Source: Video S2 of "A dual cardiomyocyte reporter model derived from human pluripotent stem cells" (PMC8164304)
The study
The authors put a fluorescent reporter into H9 human pluripotent stem cells by lentivirus, grow a line from single cells, differentiate it into cardiomyocytes (heart muscle cells) with their GiWi protocol, and test how the reporter behaves.

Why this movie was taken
It is part of the basic description of the reporter line in living cultures, on day 11 of differentiation. mCherry (red) is driven by the alpha myosin heavy chain (aMHC) promoter; the authors chose this promoter because aMHC is reported to be expressed mainly in the atrium of the human heart. Cells without promoter activity should be dark. No drug treatment is mentioned. The caption covers brightfield and mCherry videos; the first and last frames of this file show one panel with the red channel only. Videos S1 and S2 share the same caption, and whether they show the same field is not stated. Frame interval, duration and scale are not given; many frames in the file are repeats.

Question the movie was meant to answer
Is the aMHC reporter active in the living differentiated culture, where, and what do the labelled areas do over time?

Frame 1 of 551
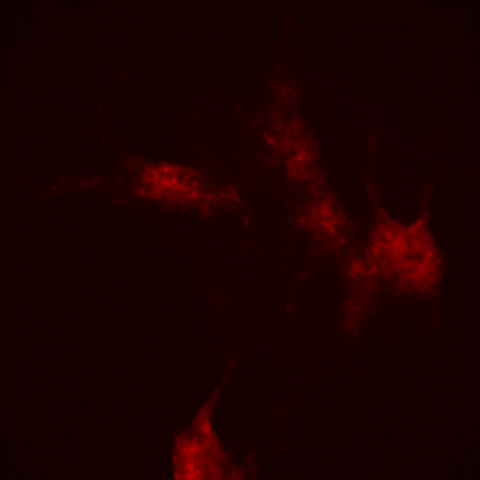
By day 11 this culture has made cells with an active aMHC promoter, and they sit in separate islands. In GiWi differentiation, Wnt signalling is first activated to produce mesoderm and then inhibited to steer it toward the cardiac fate; other work usually finds beating within the second week. aMHC is a motor protein of the sarcomere's thick filaments. In a beating cell, membrane depolarization raises calcium, troponin releases its block on actin, and myosin pulls; gap junctions spread the excitation to neighbours. Because mCherry is long-lived, it reports accumulated promoter activity rather than calcium or force, so contraction should show up as movement of the labelled tissue.

Here the reporter marks a compact aggregate touching a long, patchy band, a separate elongated island, and a cluster cut off by the field edge. Their mottled texture suggests many cells expressing at different levels, or stacked at different depths. Tapering strands leave several islands, probably cells stretched under tension or bridging toward neighbours. Part of the dark area is tissue: the companion brightfield movie (Video S1) shows the same field, with dense unlabelled cells between and around the islands and rounded, nearly bare gaps elsewhere. Whether those cells are non-cardiac or cardiomyocytes with a silent reporter is not known. Nor does the label prove atrial identity, since immature human cardiomyocytes commonly express aMHC. One frame cannot show whether the islands beat, or beat together.

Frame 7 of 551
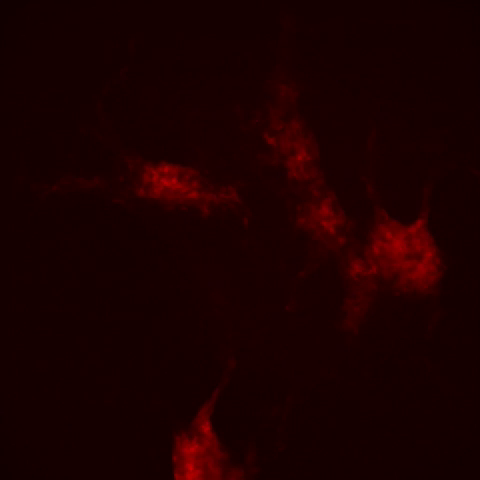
The labelled islands neither shorten nor relax visibly over these frames: the compact aggregate, the patchy band, the elongated island and the cluster at the field edge keep their outlines and internal mottling, and the edge cluster's tapering strand keeps its length. The strands are useful here, because an island that shortened should tug on them and shift their bases.

Stillness this brief has little weight. The recording brings in a new image only about every eleven file frames, so these frames probably show a single moment. Each island could be resting between beats, with calcium pumped back into the sarcoplasmic reticulum and myosin blocked from actin, or it could have been caught while held short in mid-beat; one moment cannot tell a resting length from a shortened one. The unchanged mCherry level is expected, as a stable protein made by transcription and translation should not change noticeably over a short interval.

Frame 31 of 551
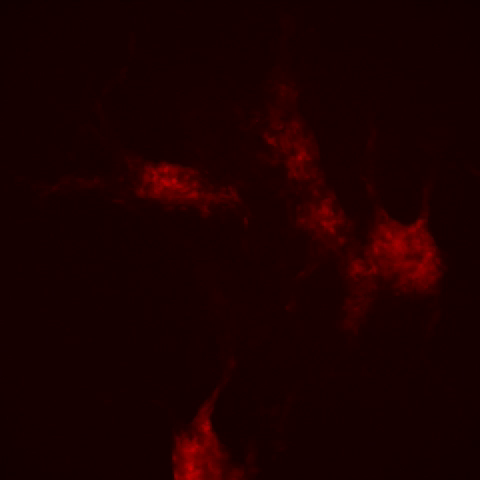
The edge cluster is relaxing: its labelled tissue lengthens and its strand slides back out, while the aggregate, band and elongated island stay still. The visible part of the cluster had been held about 3% smaller in area than the size it is now approaching, and roughly two thirds of that is given back in this interval, in steps as new images arrive. The base of the strand, which had been drawn into the cluster, moves outward with it.

This is what the second half of a beat should look like: calcium falls, troponin and tropomyosin block actin again, cross-bridges let go, and stretched attachments pull the cells back to length. The shortening phase was not recorded, so a slow release of non-muscle tension, or a pull from tissue beyond the field edge, cannot be fully excluded. The other three islands do not take part, so whatever activated this cluster was not shared with them at the same moment. The mCherry hardly changes, because the movement rearranges labelled cells without making or destroying reporter.

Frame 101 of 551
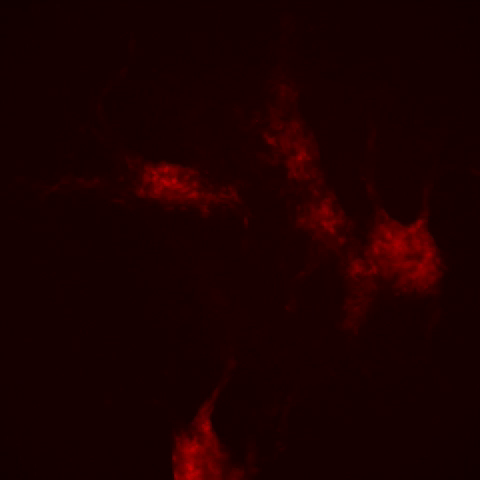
The edge cluster finishes relaxing and all four labelled areas are now at rest. Its last 1% or so of shortening is lost in small, slowing steps early in the interval, and the base of its strand settles and then stays. A fast release followed by a slow tail is common in cardiac tissue, where the last cross-bridges detach as calcium is cleared and the stretched surroundings have little recoil left to give.

The compact aggregate, band and elongated island keep their shapes throughout, so neither the end of the cluster's shortening nor the recoil of its strand disturbs them. They could be in a long pause between beats or not beating at all; nothing in this interval decides which. The faint variation in the dark area beyond the strand's tip is no larger than flicker, so it is not evidence of a cell extending or switching on the reporter.

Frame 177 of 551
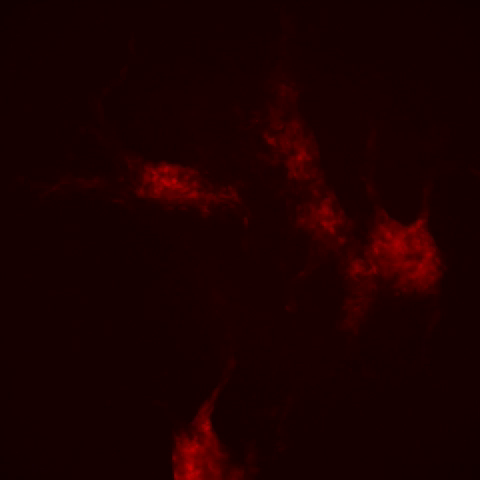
All four labelled areas rest through this interval. In the elongated island, the spacing between bright patches stays constant and the fine processes at both ends keep their positions; the band, compact aggregate and edge cluster are equally steady, and the slight changes in the faintest strands are no larger than flicker.

For the edge cluster, which was seen to relax, this is a pause in which calcium is presumably low and myosin is kept off actin. For the other three islands it may be the same, since slow pacemaking in immature cardiomyocytes can leave long gaps between beats. They could also be developing force without shortening, because cells firmly attached to a stiff dish, with sparse and poorly aligned day-11 myofibrils, may move very little, or they may not contract at all. A steady mCherry pattern cannot separate these, as the protein persists whatever the sarcomeres are doing.

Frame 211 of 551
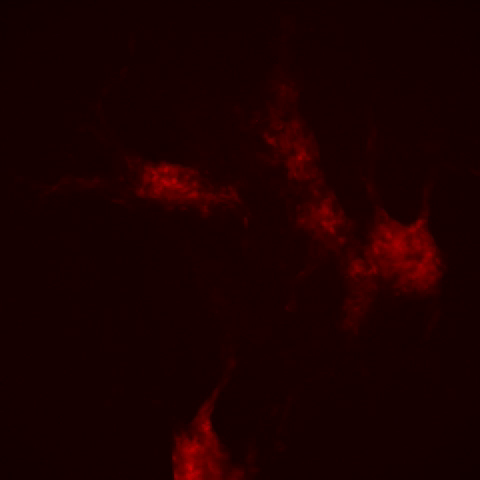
All four labelled areas stay at rest. The contact between the compact aggregate and the band is a useful test: if either partner shortened strongly while the other stayed passive, their junction should be pulled or sheared, yet the bright patches on both sides keep their spacing. The two paired strands at the aggregate's margin also keep their bases and angles, so the aggregate is not visibly pulling on them.

This does not show whether the aggregate and band are electrically coupled. Gap junctions could join them, but while both rest there is no spread of excitation to follow. The pause is now longer than the relaxation that the edge cluster went through, so if these cells beat, they spend much more of their time at rest than returning from a beat. The faintest processes look slightly dimmer, but this is within flicker and is not evidence of retraction or reporter loss.

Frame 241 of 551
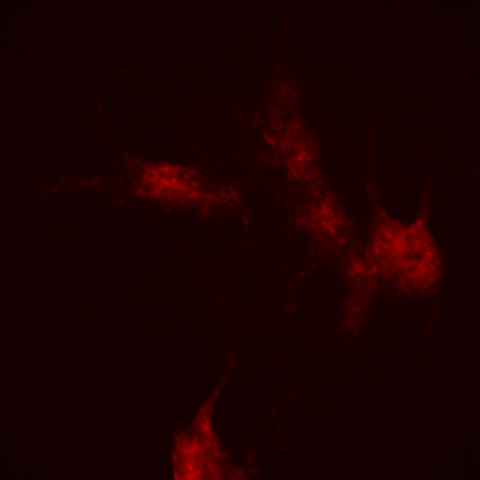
The compact aggregate begins to contract. Shortening starts at its side farthest from the band, then involves the rest of the aggregate, and by the end of the interval it covers about 2% less area; the arm of the band at the contact is by then being drawn in or shortening too. The far half of the band, the elongated island and the edge cluster are still at rest. The aggregate's opposite margins move toward each other and one of its two strand bases is pulled inward, so the tissue is closing on itself rather than drifting.

This is the pattern expected when cells depolarize, calcium rises, troponin frees actin and sarcomeres shorten together. The early corner may hold the cells that fire first, or excitation may enter there from unlabelled tissue. The edge cluster, which relaxed from its own shortening much earlier, does not join, so the two probably have separate triggers. The inward-curving margin between the two strands was already present at rest and fits steady tension between anchored points, or simply the rim of a cell-free gap; the contraction adds to a shape that was there before.

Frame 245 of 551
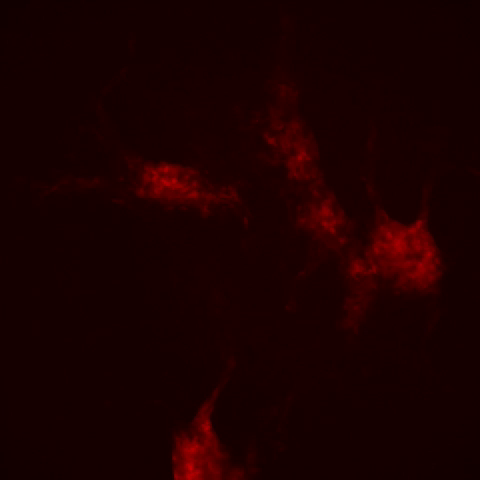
The contraction strengthens in the aggregate and takes hold in the adjoining half of the band. The aggregate is now nearly 3% smaller in area, both of its strand bases have been drawn inward, and the near region of the band and the arm below the contact move toward the aggregate. The far region of the band has barely moved, and the elongated island and edge cluster are still at rest.

Movement reaching the band one recorded image after the aggregate fits excitation passing through gap junctions at their contact. A passive pull by the aggregate would give part of the same motion, but the near band also begins to shorten along its own length, which a pull alone would lengthen. The time step is unknown, so no conduction speed can be given. Stopping partway along the band is no proof of a block, because only one new image has arrived in this interval.

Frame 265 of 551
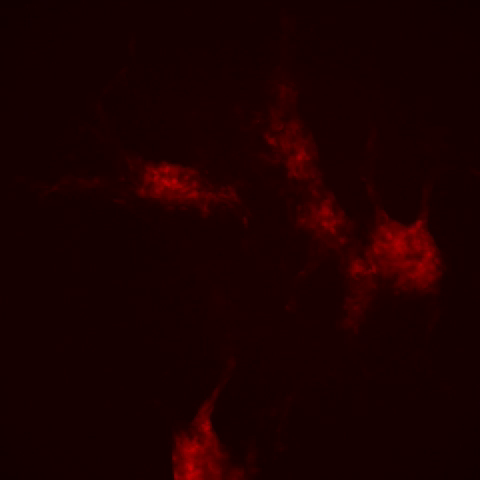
The contraction travels on: the far region of the band shortens next, and the elongated island follows about one recorded image later. The far band closes in on its own centre, losing about 5% of its area, and the two ends of the elongated island move toward each other by about 2% of the island's length. Its hooked process is drawn back toward the island, so the gap to the band widens slightly rather than being pulled shut.

That detail matters. If the band were only tugging the elongated island, the near end would move toward the band; it moves away, so the island's own sarcomeres must be shortening. The order of aggregate, near band, far band and then elongated island fits excitation spreading across the culture, probably through cells in the dark gap, which brightfield of this field shows to be continuous tissue. In other cultures, coupled non-muscle cells load cardiomyocytes electrically and slow conduction (PMC7113375), so such a bridge could delay the beat. Independent firing in sequence is possible but less likely. The edge cluster stays still, so the wave does not reach it or finds it unable to respond.

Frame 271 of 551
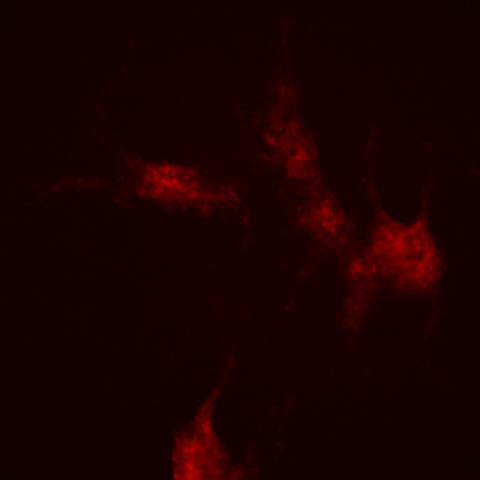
The contraction deepens in every island it has reached, and the band, aggregate and elongated island are now close to full shortening. The far region of the band has lost about 6% of its area, and the aggregate and elongated island roughly 3.5% each. Labelled tissue looks slightly brighter as it shortens, by a few per cent, because the same mCherry is packed into less area; the reporter itself cannot be made that fast.

The band does not shorten as one rod. Its far region pulls toward its own centre while the near region is drawn toward the aggregate, so the dimmer neck between them is stretched. The neck therefore behaves as a weaker or less active link, which would fit fewer or thinner cardiomyocytes there, yet activation has already passed it, directly or around it through neighbouring tissue. The edge cluster still does not take part.

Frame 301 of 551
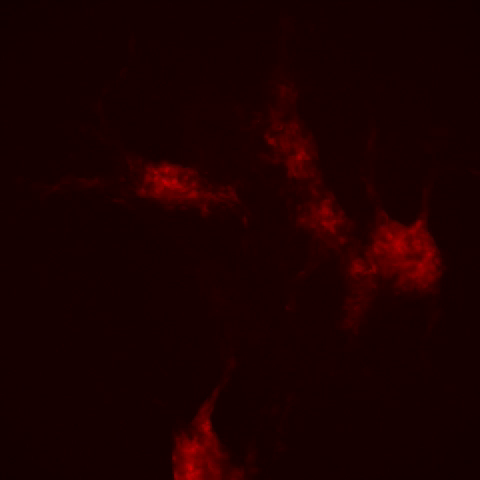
The band and aggregate hold their contraction, and the elongated island, which started last, continues to its peak at a little over 4% less area. The arm of the band beyond its contact with the aggregate stays drawn in toward it, and the hooked process of the elongated island is still pulled back. The near region of the band shifts a little away from its earlier path as the far region reaches its full pull, so neighbouring parts are now working against each other.

A held plateau means that calcium stays high enough, or cross-bridges stay attached long enough, for force to persist after the wave has passed. Immature human cardiomyocytes clear calcium slowly in other work, which would prolong this phase. The thin side process of the band keeps its course and the small bright spot near its end, so it is probably adhered along its length, or too weakly loaded to be moved. The edge cluster remains still, outside this beat.

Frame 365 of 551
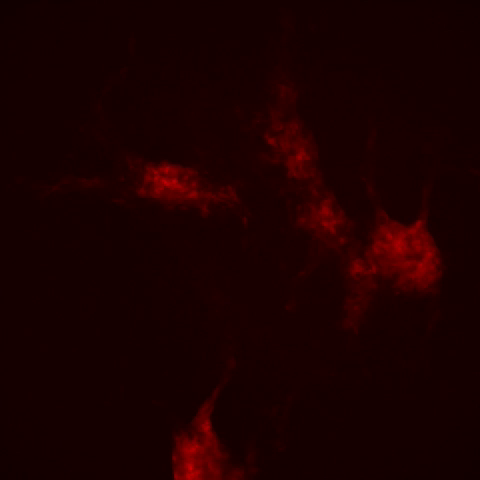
The aggregate, band and elongated island remain contracted, with the first small loss of shortening. The far region of the band and the aggregate have given back roughly an eighth of their area change and the elongated island less than a tenth, while the near region of the band lengthens more, and its position swings back as the pull from its neighbours shifts.

This long plateau followed the spread of activation and is shared by all three islands, which supports one beat carried across them rather than three unrelated twitches. Force begins to fall when calcium is pumped back into the sarcoplasmic reticulum or out of the cell faster than it enters. Early lengthening in the near band need not mean that its cells relax first: it lies between two stronger pulling regions and can be stretched while still active. The edge cluster stays at its resting shape, so the shared activation excludes it. The faintest strands vary only within flicker.

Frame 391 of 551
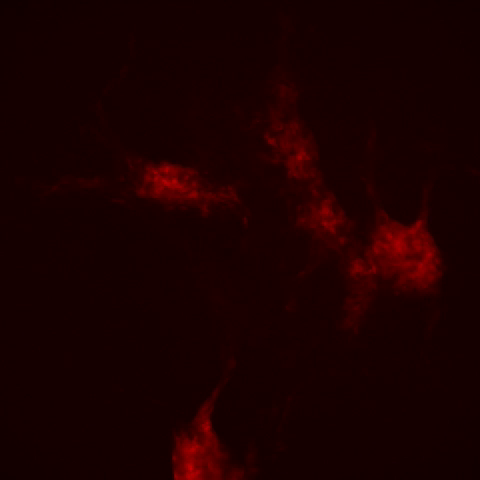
The contracted islands begin to relax in earnest. The elongated island gives back about a quarter of its shortening and its hooked process starts to slide out again; the far region of the band lengthens by a smaller share, and the aggregate has lost only a little. The island that was activated last is thus ahead in relaxing, at least by this small margin. In the heart, late-activated muscle often has shorter action potentials, which could give the same trend, but different load or cell number would do as well.

A very faint haze lies between the edge cluster's strand tip and the hooked process, where brightfield of this field shows a ridge of dense tissue, so weakly labelled or out-of-focus cells are a likelier source than empty dish. It comes and goes only within flicker, so it is not a growing connection. Despite that tissue, the edge cluster has not moved with the other islands during their beat, so it provides no visible electrical link.

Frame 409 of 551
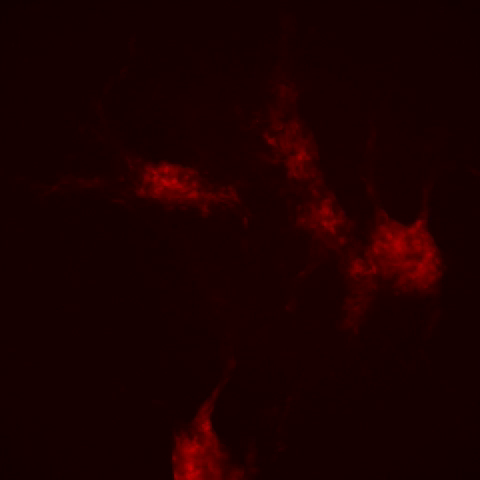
Relaxation is now under way in all three islands. The elongated island has given back more than half of its shortening, its ends move apart and its hooked process slides back toward its resting place; the band's far region and the aggregate follow, each still holding half or more of theirs. The bright patches spread apart again inside margins that move outward, and the tissue loses the slight gain in brightness that came with packing.

This is the expected course as calcium is cleared: tropomyosin covers the actin sites, cross-bridges detach, and the stretched attachments and neighbouring unlabelled tissue pull the cells back to length. The two inward-drawn strand bases of the aggregate return with it. The edge cluster's strand keeps its length, so it has taken no part in either the shortening or the relaxation of this beat. The reporter's level in each island is otherwise unchanged, as nothing in one beat should alter a stable protein.

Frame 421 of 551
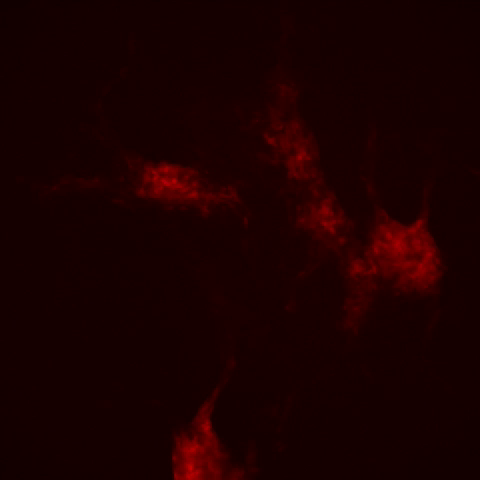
The aggregate and the band complete most of their relaxation. The far region of the band gives back the most in this interval, from about 3.6% to 1.3% less than its resting area, and the aggregate halves what remained, to about 1%. The aggregate's margin, its two strand bases and the arm at the contact all move back outward together, and the patches inside it spread apart. The elongated island also eases to within about 1% of rest.

The three islands now approach rest almost together, although they began to shorten one after another. Relaxation is set largely by how fast each cell lowers its calcium and by the recoil of what it pulled on, so it need not retrace the order of activation. All the labelled processes stay attached through the cycle, which means that their adhesions withstood the extra pull. The edge cluster remains still.

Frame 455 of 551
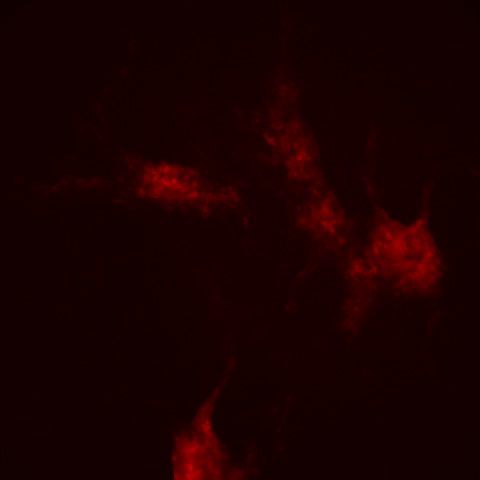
The last of the contraction fades slowly. The aggregate, the far region of the band and the elongated island start this interval about 1% short of their resting area and give back perhaps a third to a half of that, with no new shortening anywhere. Such a tail after the main release fits slow removal of the remaining calcium together with viscous creep of cells and matrix back to shape; the movie cannot weigh these against each other.

The thin strand arching away from the elongated island keeps its course and its weak brightness, so it has neither retracted nor broken after being next to a full beat. A process stretched beyond its adhesions would be expected to draw its tip back or thicken toward its base, and it does neither. The edge cluster also stays at rest. Since its own relaxation at the beginning it has not beaten again, so its cycle, if it repeats, is longer than the time recorded so far.

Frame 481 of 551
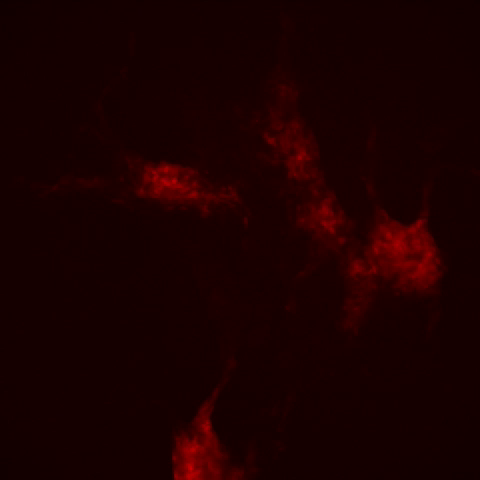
The three islands settle into rest after their beat. The aggregate and band lose nearly all of the small shortening that remained, and the elongated island is within about half a per cent of its resting area, close to what can be told apart from flicker. Along the band, the small bright patch on its flank, the two brighter regions and the dimmer neck are back at the spacing they had before the beat, so the neck recovered from being stretched.

Return to the same shape shows that this was reversible muscle contraction rather than migration, detachment or a lasting collapse of the tissue. The arching strand keeps its course, and its slight changes in clarity are within flicker of a weak signal. No second wave begins, and the edge cluster is still. In these cells diastole appears to be long compared with the time the tissue spends shortening, although the real durations are unknown.

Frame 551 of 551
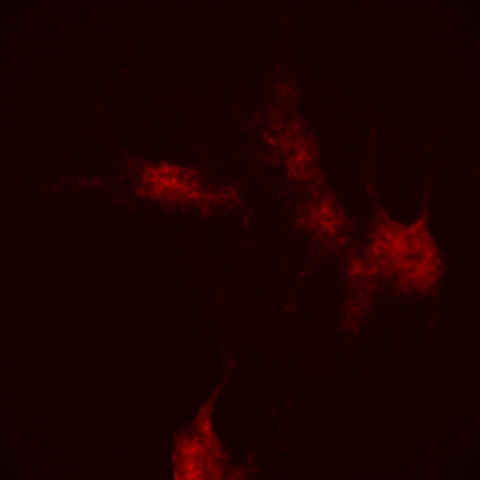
The labelled islands end the movie at rest, with the same outlines, patches and attached processes as in the pause before the beat. The elongated island's hooked tip, the aggregate's strand bases and the edge cluster's strand all hold their places, and no second contraction starts. The thin arching strand still follows its original course.

For the question behind the movie, the aMHC reporter is active at day 11 in discrete islands, and the labelled tissue contracts. Most of it took part in one beat that spread from the aggregate along the band to the elongated island and then reversed, while the edge cluster only relaxed from an earlier shortening of its own. The reporter neither spread nor faded beyond small changes that followed tissue packing. One recorded beat cannot give a rate or show rhythm, and timing is needed for either. A calcium or voltage indicator would test the path of excitation, and a ventricular marker would test atrial identity.

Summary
By day 11, cells in this culture had switched on the aMHC promoter and accumulated mCherry. They lay in separate islands: a compact aggregate touching a patchy band, an elongated island, and a cluster cut by the field edge. aMHC is a sarcomere motor. In a working cardiomyocyte, depolarization raises calcium, troponin frees actin, myosin shortens the cell, and gap junctions pass excitation to neighbours. The reporter shows promoter history, so beating appears as tissue movement.

The edge cluster opened the movie about 3% short in area and relaxed by about frame 61. All areas then rested. At about frame 232 the aggregate began to contract; the near band followed at 241–243, the far band at 254 and the elongated island at 265. They held a plateau, at about 3.5–6% less area in the aggregate, far band and elongated island, and relaxed mainly between 391 and 421, with a tail to about 481. The edge cluster did not join. mCherry brightened by only a few per cent as tissue packed together, then returned. A new image arrives only about every eleven file frames and real time is unknown, so no rate or speed can be given.

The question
The movie answers most of this. The reporter is active in living day-11 culture, in discrete islands that neither spread nor lose signal. The labelled areas beat: three contract once in sequence and recover, and the fourth relaxes from a separate shortening. The companion brightfield movie (Video S1) shows the same field and the same sequence, with the edge cluster relaxing first and a later contraction running from aggregate to band to elongated island.

The movie does not establish beat rate or rhythm, nor that spread is electrical, since only movement is seen. Brightfield shows dense cells in much of the dark area but not whether they are cardiac. The label does not prove atrial identity, since immature human cardiomyocytes commonly express aMHC.

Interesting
1. Contraction crosses a dark gap to the elongated island, whose near end moves away from the band as it shortens, so it is not simply tugged. In brightfield, the unlabelled tissue in the gap is stretched while the islands shorten. It may carry excitation while adding little force; coupled non-muscle cells slow conduction in other cultures (PMC7113375). Confidence is high in the order of movement, moderate in an electrical link. Calcium or voltage imaging with connexin 43 staining, or cutting the bridge, would test it.

2. The edge cluster is out of step with the rest although tissue lies between them. It may have its own pacemaker and poor coupling, or be driven from outside the field. Confidence is high that it did not join this beat, low in the cause. A wider, longer recording, or pacing one island, would separate these.

3. mCherry is uneven within each island, and the band's dim neck is stretched while the regions on either side shorten. It probably holds fewer, thinner or less mature cardiomyocytes, or cells with a partly silenced transgene. Confidence is high in the pattern, low in the cause. Confocal stacks with troponin T and endogenous aMHC staining would help.

